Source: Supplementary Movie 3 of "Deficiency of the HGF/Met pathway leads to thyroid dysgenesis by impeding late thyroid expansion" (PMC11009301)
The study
The authors use zebrafish lines from a chemical mutagenesis screen, with mutations in hgfa (a secreted growth factor) or met (its receptor), and mice lacking Met in the thyroid, to ask what this signalling does during thyroid development.

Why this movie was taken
It is one of a set of live recordings of a wild-type, an hgfa mutant and a met mutant embryo; this is the met mutant (from the text, homozygous for the missense change I284N). The embryo carries the transgene tg:EGFP, so green marks thyroid cells, which express thyroglobulin (tg); no other tissue is labelled. Single panel, ventral view, anterior to the left. Filming began at 56 hours post-fertilisation and is described as covering 16 h; the printed clock runs from 0:00 to about 14:45 (h:min) in the usable frames. Frame interval not stated. Scale bar 30 µm.

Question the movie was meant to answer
What happens to the shape, extent and position of the labelled thyroid tissue over this period in a met mutant embryo?

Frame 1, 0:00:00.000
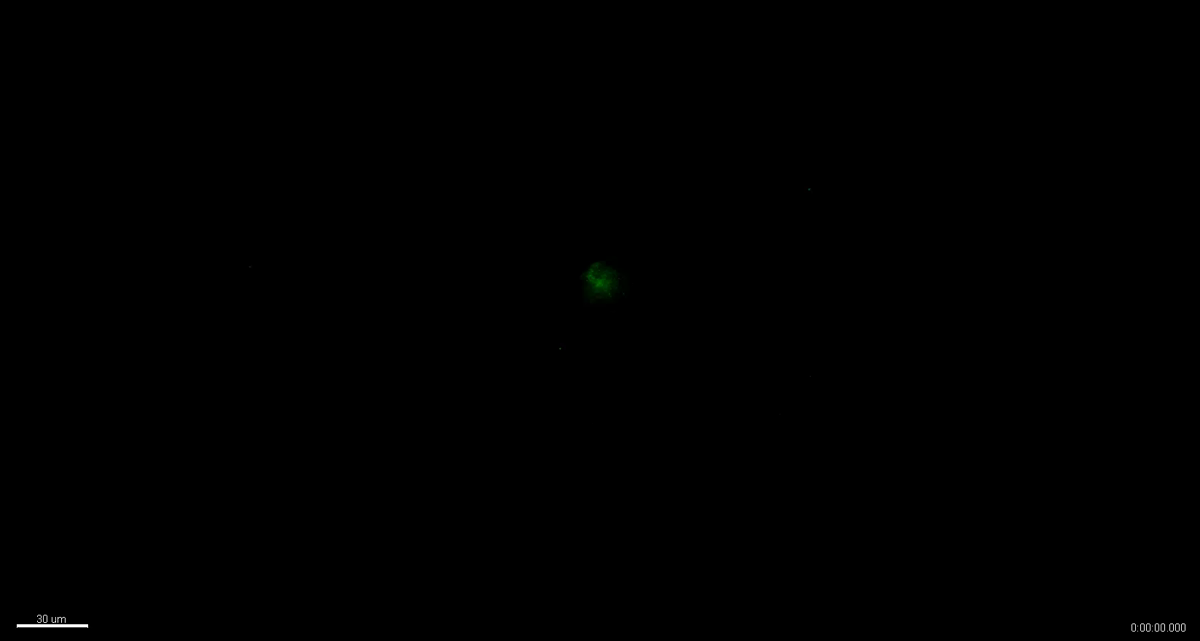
The thyroid primordium begins the movie as one compact cluster of differentiated cells. The tg:EGFP reporter is already on, but its signal is confined to a single patch roughly 15 µm across, small enough to represent only a few cells. A dimmer pocket near its anterior edge could be an early lumen, but cell borders and polarity cannot be resolved.

The thyroid arises from ventral pharyngeal endoderm, buds off and settles near the cardiac outflow tract. Known zebrafish work places the first follicle at about 55 hours, after which the tissue extends along the midline beside the ventral pharyngeal vessels. Follicle cells secrete thyroglobulin into a lumen, where it serves as the scaffold for thyroid hormone synthesis, so tg expression marks functional differentiation.

Hgf is secreted, and its binding to the receptor tyrosine kinase Met can promote motility, loosened cell contacts, proliferation or survival, depending on the tissue. I284N probably lies in Met's extracellular ligand-binding region. The experiment asks whether thyroid tissue spreads, elongates or moves normally when Met is impaired. The reporter shows that these cells reached tg expression in the mutant. One frame cannot show whether compactness is a defect or simply the starting state, and the unlabelled vessels and pharynx leave no landmark for absolute position.

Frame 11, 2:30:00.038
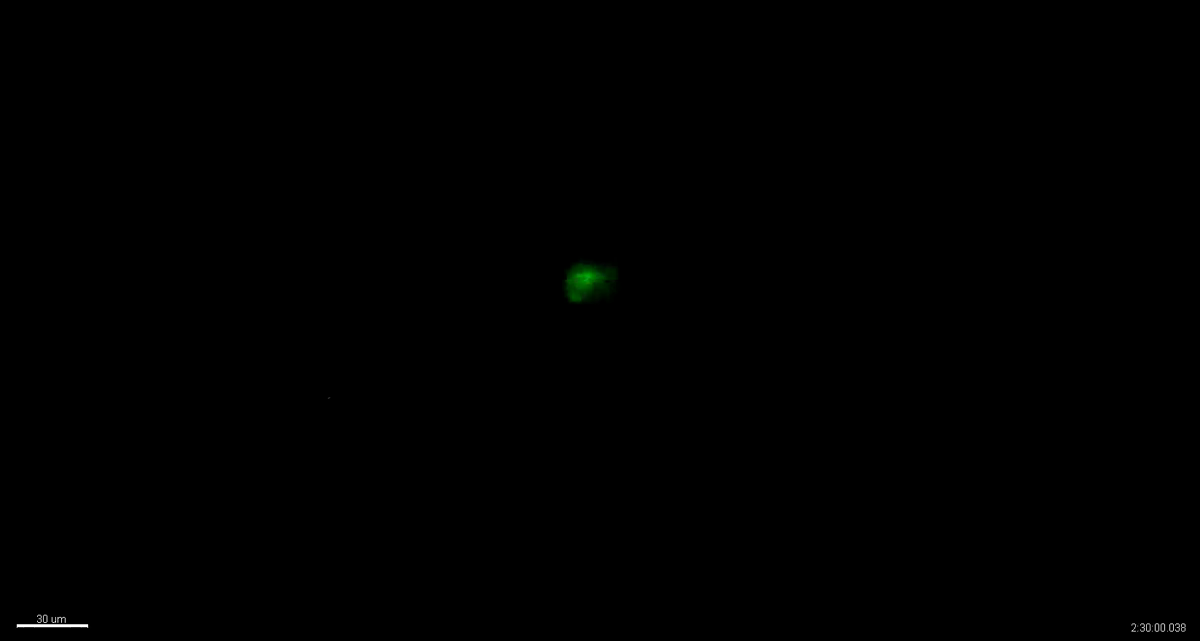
The thyroid primordium has broadened modestly along the anterior-posterior axis while staying one cohesive cluster, now about 22 by 16 µm. Its anterior margin advanced by roughly 7 µm, after first bulging obliquely sideways within 45 minutes, while its posterior margin stayed nearly in place. This argues against simple drift of the embryo as the sole cause, though the tissue may also be turning in the mount.

The tg:EGFP signal is stronger, consistent with continued reporter accumulation in differentiating cells. Some of the apparent growth could therefore be dim cells at the edge becoming detectable. Rearrangement or flattening of existing cells is another possibility; no division is resolvable. No labelled cell is seen to leave the cluster.

The possible lumen near the anterior edge is not recognisable now, but compression smooths fine detail in these dim frames, so its absence tests nothing and the lumen stays unproven. Impaired Met thus does not prevent early reshaping in this embryo, but whether sustained elongation follows remains open.

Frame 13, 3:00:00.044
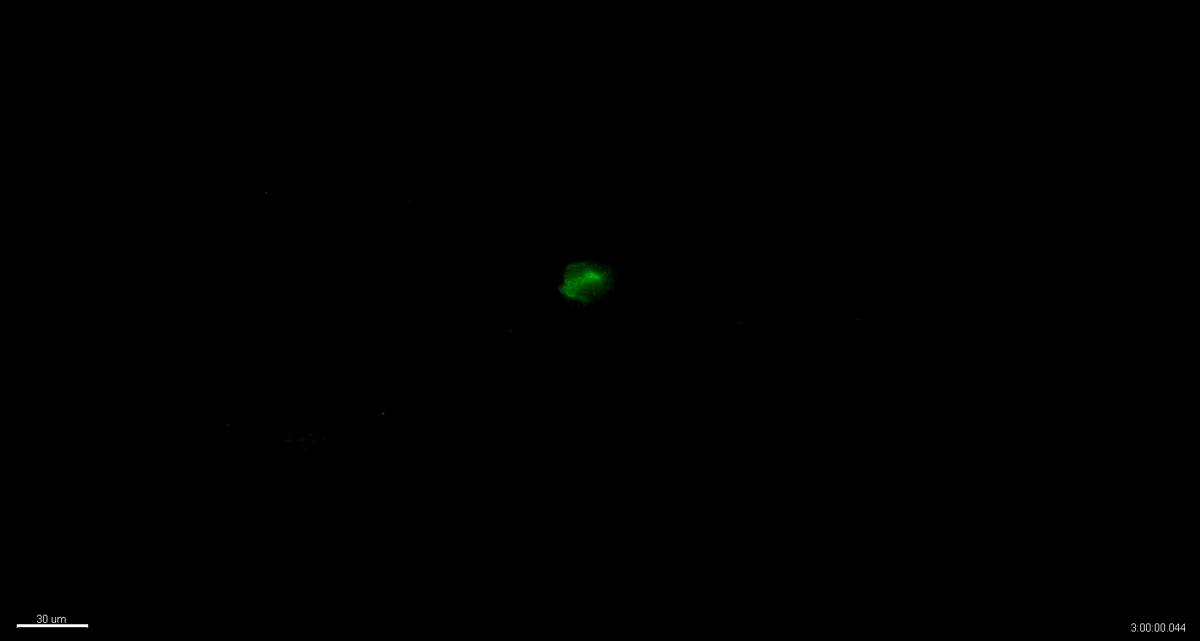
The thyroid primordium holds together as one compact cluster and does not elongate further over this half hour. It still measures about 22 by 17 µm. Its anterior and posterior margins both shift anteriorly by roughly 2 µm, which fits a small displacement of the whole tissue or embryo better than active spreading at one end. The anterior face now reads as a straight edge between two corners, one of them drawn to a point; cells may be readjusting within the group, though this frame is also more finely resolved than those before it.

A brighter oblique band of tg:EGFP persists inside the cluster. It could mark cells with more reporter or overlapping cells in depth, but it does not establish a polarised follicle or lumen.

A short string of faint specks is now visible far anterior and to one side. It is too distant, about 100 µm or more, to be cells that left the cluster within half an hour, and its sudden appearance may only reflect the recording's compression keeping dim detail in this frame. Weakly fluorescent neighbouring tissue is more likely. The early anterior broadening has not yet become sustained extension.

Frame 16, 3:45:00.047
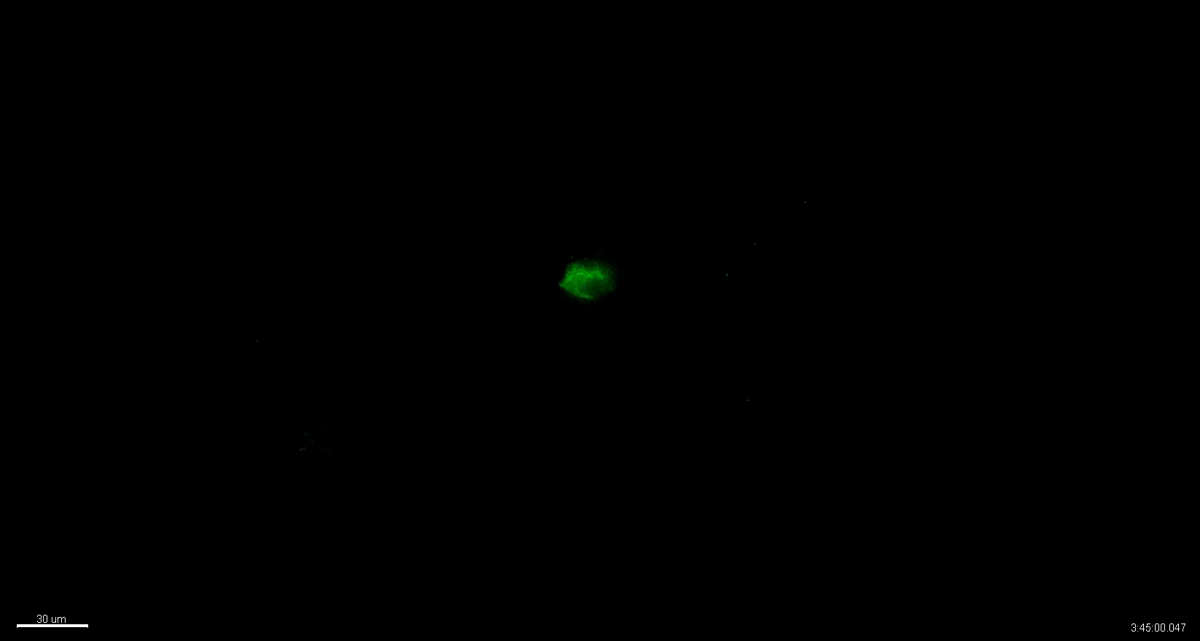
The thyroid primordium is still a single cohesive group and has reshaped slightly rather than extended. At about 23 by 17 µm its footprint is almost unchanged, and the anterior tip has held its position. The anterior face, blunt with two corners before, now tapers to one point because one corner has rounded away while the other stays. Cells at that end may be shifting or changing shape, but a slight turn of the tissue would look the same, and the tip has not advanced as a migrating front would.

The oblique band of stronger tg:EGFP signal has given way to a brighter zone along one side and a thin bright rim along the other, with a dimmer pocket between them toward the posterior. This could be an early lumen or simply a cell with less reporter; it needs to persist to count as a follicle.

Single specks change place between frames, as background does, but a small patch stays where the distant string was. It is probably weakly fluorescent tissue at a fixed site, not escaped thyroid cells on the move.

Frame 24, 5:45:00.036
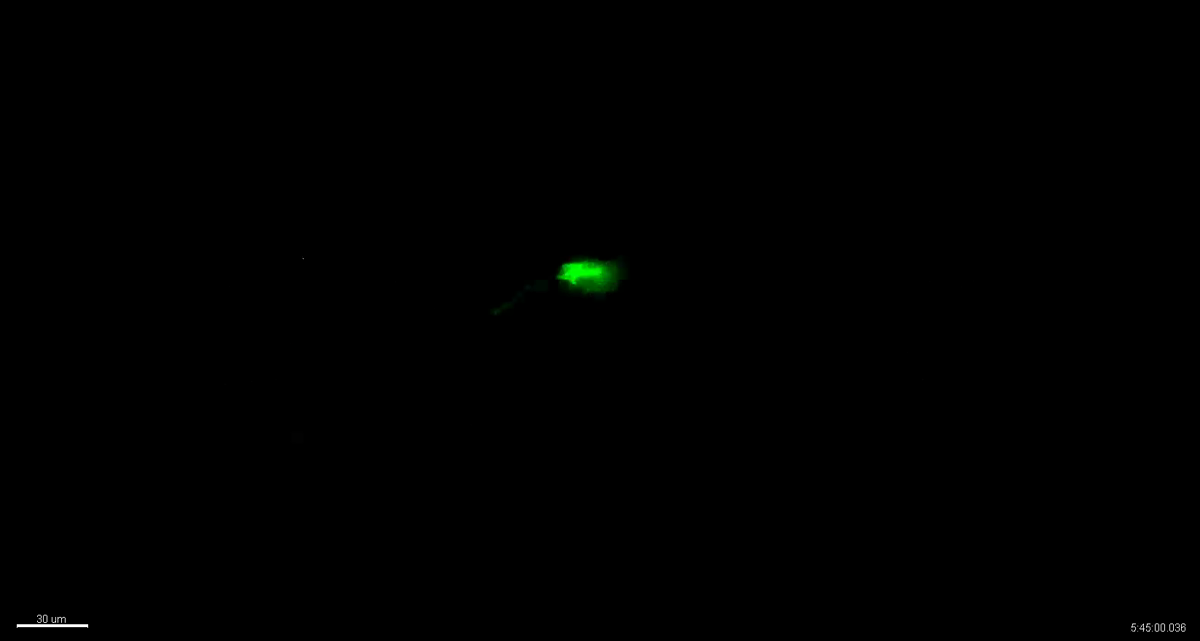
The thyroid primordium stays cohesive while a faint strand becomes detectable, reaching obliquely anterior and to one side. None was visible at 3:00; dim patches lay about 10 and 23 µm from the anterior margin at 4:45, and by 5:45 they read as a thin, beaded line ending nearly 30 µm away. Their order of appearance says little about growth, because compression drops or smears signal this dim. The strand could be thin thyroid processes, cells just gaining reporter, or weakly fluorescent neighbouring tissue. A gap remains beside the cluster, so continuity is unproven, and without labelled vessels it cannot be tied to an artery.

The main cluster becomes slightly longer and narrower, about 27 by 15 µm. Its anterior part brightens most in tg:EGFP, mainly after 5:00, consistent with uneven reporter accumulation, though a focus change could contribute. The posterior pocket and its bright rim can be followed until about 4:30 and are then not readable, so the lumen remains unproven.

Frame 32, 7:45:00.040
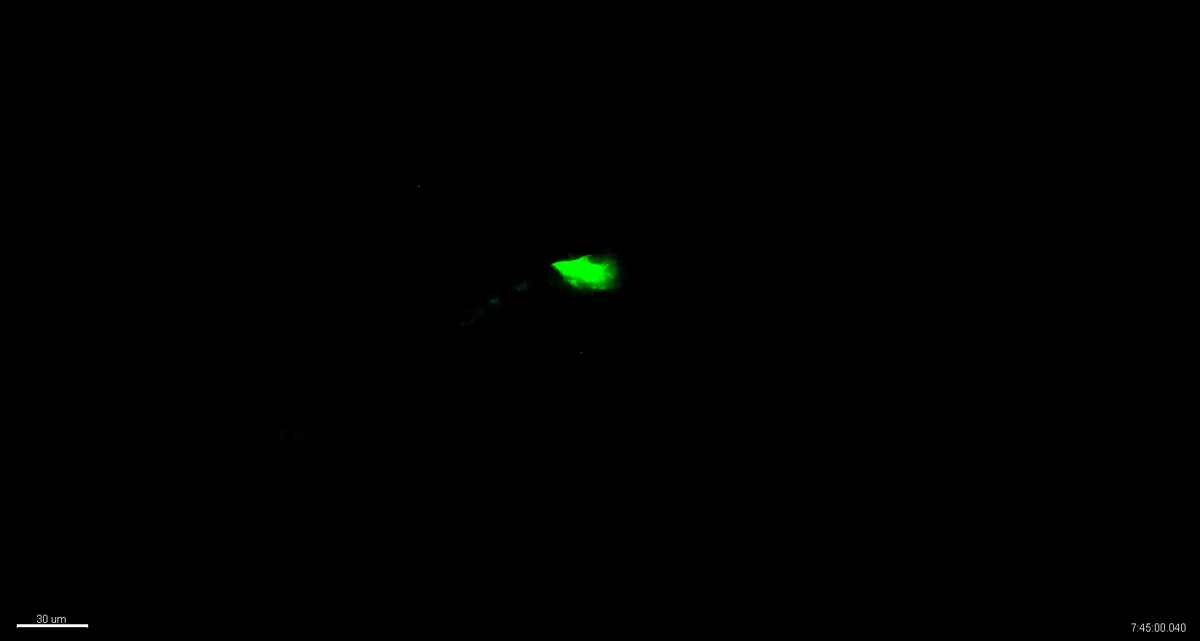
The thyroid primordium keeps accumulating reporter and changes shape, but barely extends. At about 29 by 15 µm it has gained only some 2 to 3 µm anteriorly over two hours, with its posterior edge nearly fixed. Strong tg:EGFP signal, first concentrated anteriorly, now fills most of the cluster, the clearest rise coming around 6:45, so differentiation continues despite impaired Met. A small pocket is present near the anterior end from 6:00 and lies along one flank at 6:45 to 7:15; by 7:30 it has filled or is hidden by near-saturated signal. It could be a small cavity or a dim cell, so a lumen remains unproven.

The cluster's outline becomes angular, with a pointed anterior tip and a lateral corner sharpest around 7:00. Edge cells may be pulling on their surroundings or extending short protrusions, though none leaves.

The faint strand is continuous at 6:00 to 7:00, with a short side branch at first. Its far end then lies roughly 10 µm farther anterior by 7:30, while its near end stays put. Its later break-up into patches is probably compression dropping weak signal, not loss of a structure. The main mass has not fed cells into it.

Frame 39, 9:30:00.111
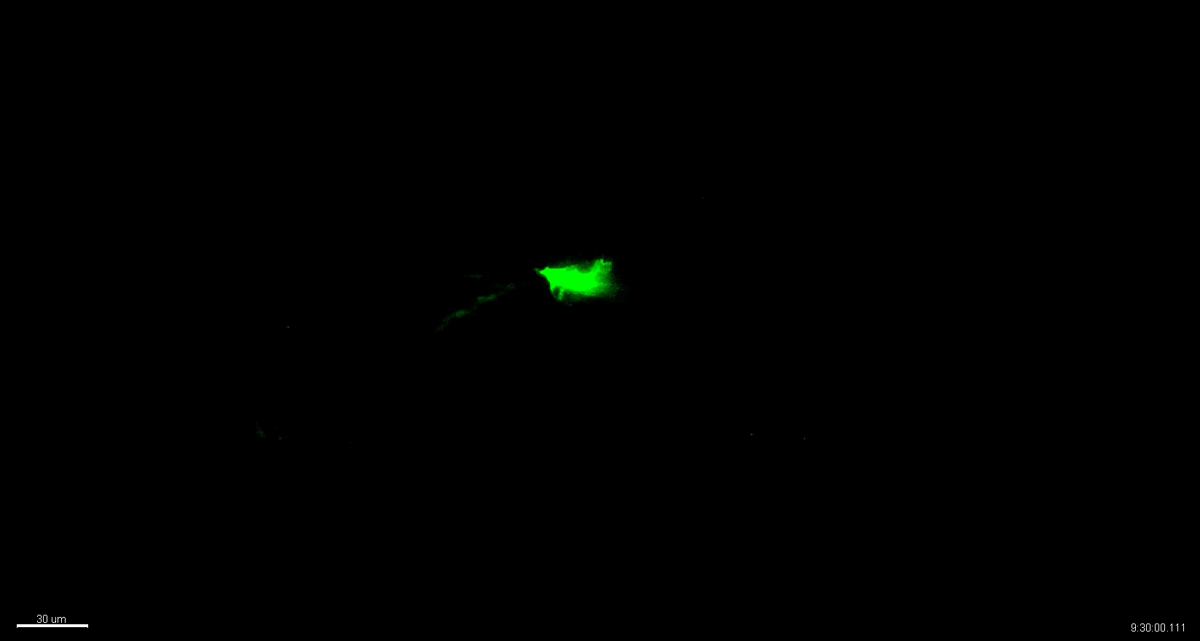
The thyroid primordium puts out a short protrusion and partly withdraws it, without moving its main mass. By 8:15 the anterior tip has drawn into a taper about 7 µm longer, and by 8:30 it hooks toward the faint strand. At 9:00 a fine side thread about 5 µm long points a different way; by 9:15 the tip is short again, then slightly longer at 9:30. The posterior edge hardly moves. Edge cells probably probe or pull on their surroundings, so impaired Met does not abolish protrusive activity here, though no cells follow the tip.

One rounded lobe is present on a posterior flank from 8:15, and from about 9:00 another appears on the opposite side; by 9:30 short fingers border a dark notch there. These may be cells bulging outward or small protrusions. A dark-centred lobe could suggest a lumen, but its form keeps changing.

The strand looks sharp and continuous again at 9:00, with the second faint line already seen near 6:00, so it probably persisted while compression hid it. It keeps its course, favouring a stable structure over migrating cells, but its far end lies several micrometres farther anterior while the cluster's posterior edge stays in place. Surrounding tissue may be shifting forward past the cluster. A gap still separates the two.

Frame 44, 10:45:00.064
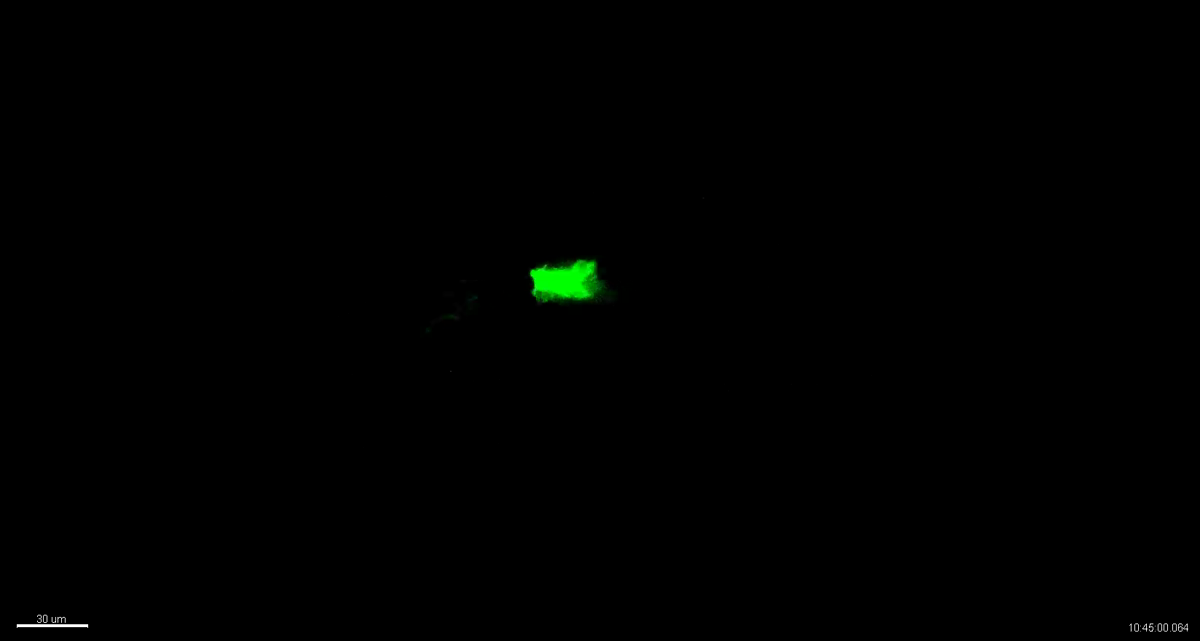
The thyroid primordium pulls in its anterior taper and settles into a shorter, squarer cluster, so the earlier protrusion did not lead to sustained extension. The point is blunted by 10:00, and by 10:45 the anterior face is broad and slightly concave between two corners. The strongly tg:EGFP-positive mass shortens from about 31 to 27 µm, with width near 17 µm. Edge cells probably withdrew the process and rounded up or repacked, though a slight turn of the tissue could contribute.

The posterior corner and distant strand both move several micrometres anteriorly, so much of the displacement is probably shared embryo movement rather than thyroid migration. The strand becomes faint and patchy, which compression alone can cause in signal this weak, and the cluster does not join it.

A rimmed, dark-centred lobe on one flank lasts from 9:45 to about 10:15, then fills in. It could be a bulging cell or a small cavity, but its loss again leaves a lumen unproven. The posterior edge becomes notched, with dim signal beyond it, perhaps weaker or deeper cells.

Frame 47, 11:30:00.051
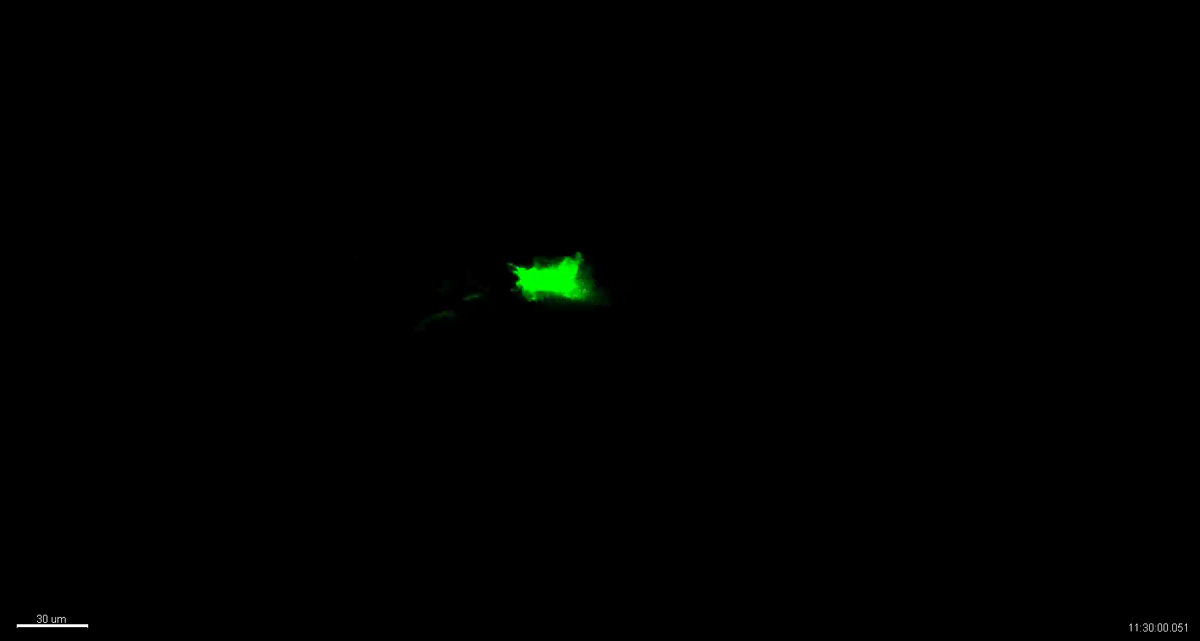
The thyroid primordium sends out fine protrusions from its anterior face while its main mass stays cohesive and hardly lengthens. One anterior corner sharpens by 11:00 and draws into a thin, faintly hooked process about 6 µm long by 11:15. By 11:30 the process is shorter relative to the cluster, with several smaller spikes beside it. Edge cells are probably probing their surroundings through actin-driven extensions, so protrusive activity recurs with impaired Met, but no cell body follows.

The anterior face and posterior corner both advance roughly 6 µm, leaving the mass about 28 to 29 µm long: displacement, not elongation. The nearest strand segment barely moves, although its far end shifts anteriorly by a few micrometres. Purely shared embryo movement, which I favoured earlier, therefore explains this less well; the cluster may be sliding as a unit, or turning or deforming with tissue at another depth. The strand remains separated from the cluster, and its changes in visibility are too compression-dependent to read as signal. Dim tg:EGFP signal persists behind the cluster, perhaps from weaker or deeper cells.

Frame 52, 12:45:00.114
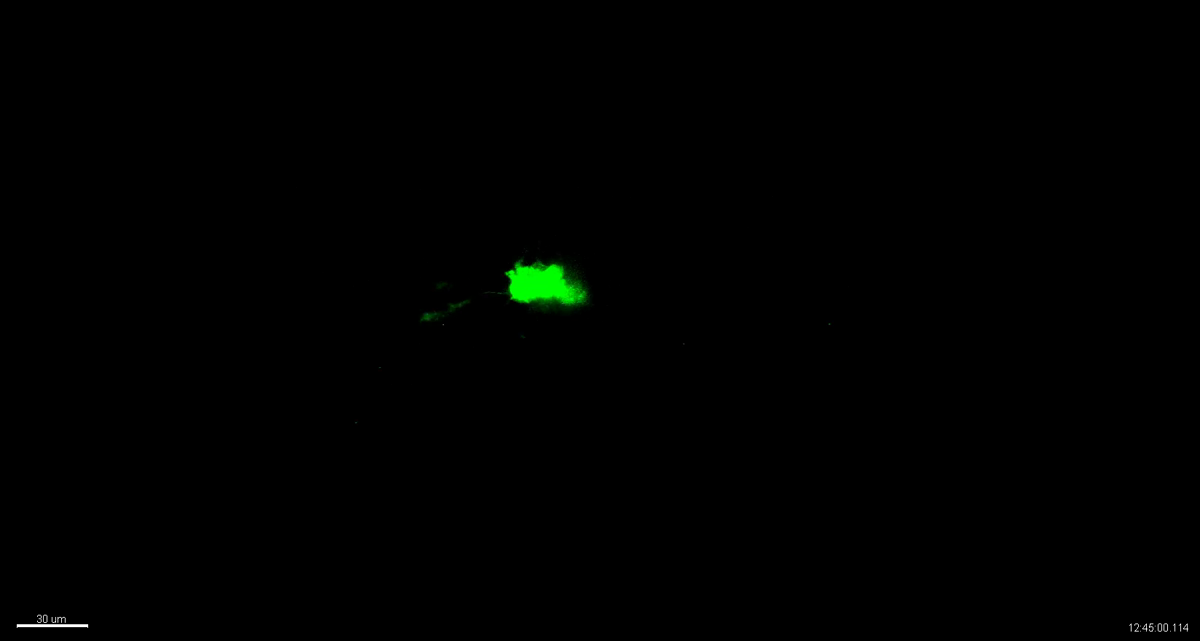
The thyroid primordium maintains a fine anterior process for about an hour, yet its cell mass does not follow and stays compact. By 11:45 the anterior face is deeply concave between two drawn-out corners. One corner shortens, while the other already carries a thread about 8 µm long at 11:45, which persists and reaches roughly 11 µm by 12:45. It is probably a filopodium-like extension or a retraction fibre under tension. Meanwhile the concavity fills until the face is nearly flush, probably as cells bulge or repack between the corners. The densely labelled mass is about 25 by 17 µm, so there is no net elongation.

The thread points toward the distant strand and narrows the gap to several micrometres, without visibly joining it. This makes a physical link more plausible than I allowed, though a shared path along unlabelled tissue would look similar.

The sharp posterior corner rounds off, while tg:EGFP strengthens in the dim posterior zone, suggesting attached cells gaining reporter or moving into focus.

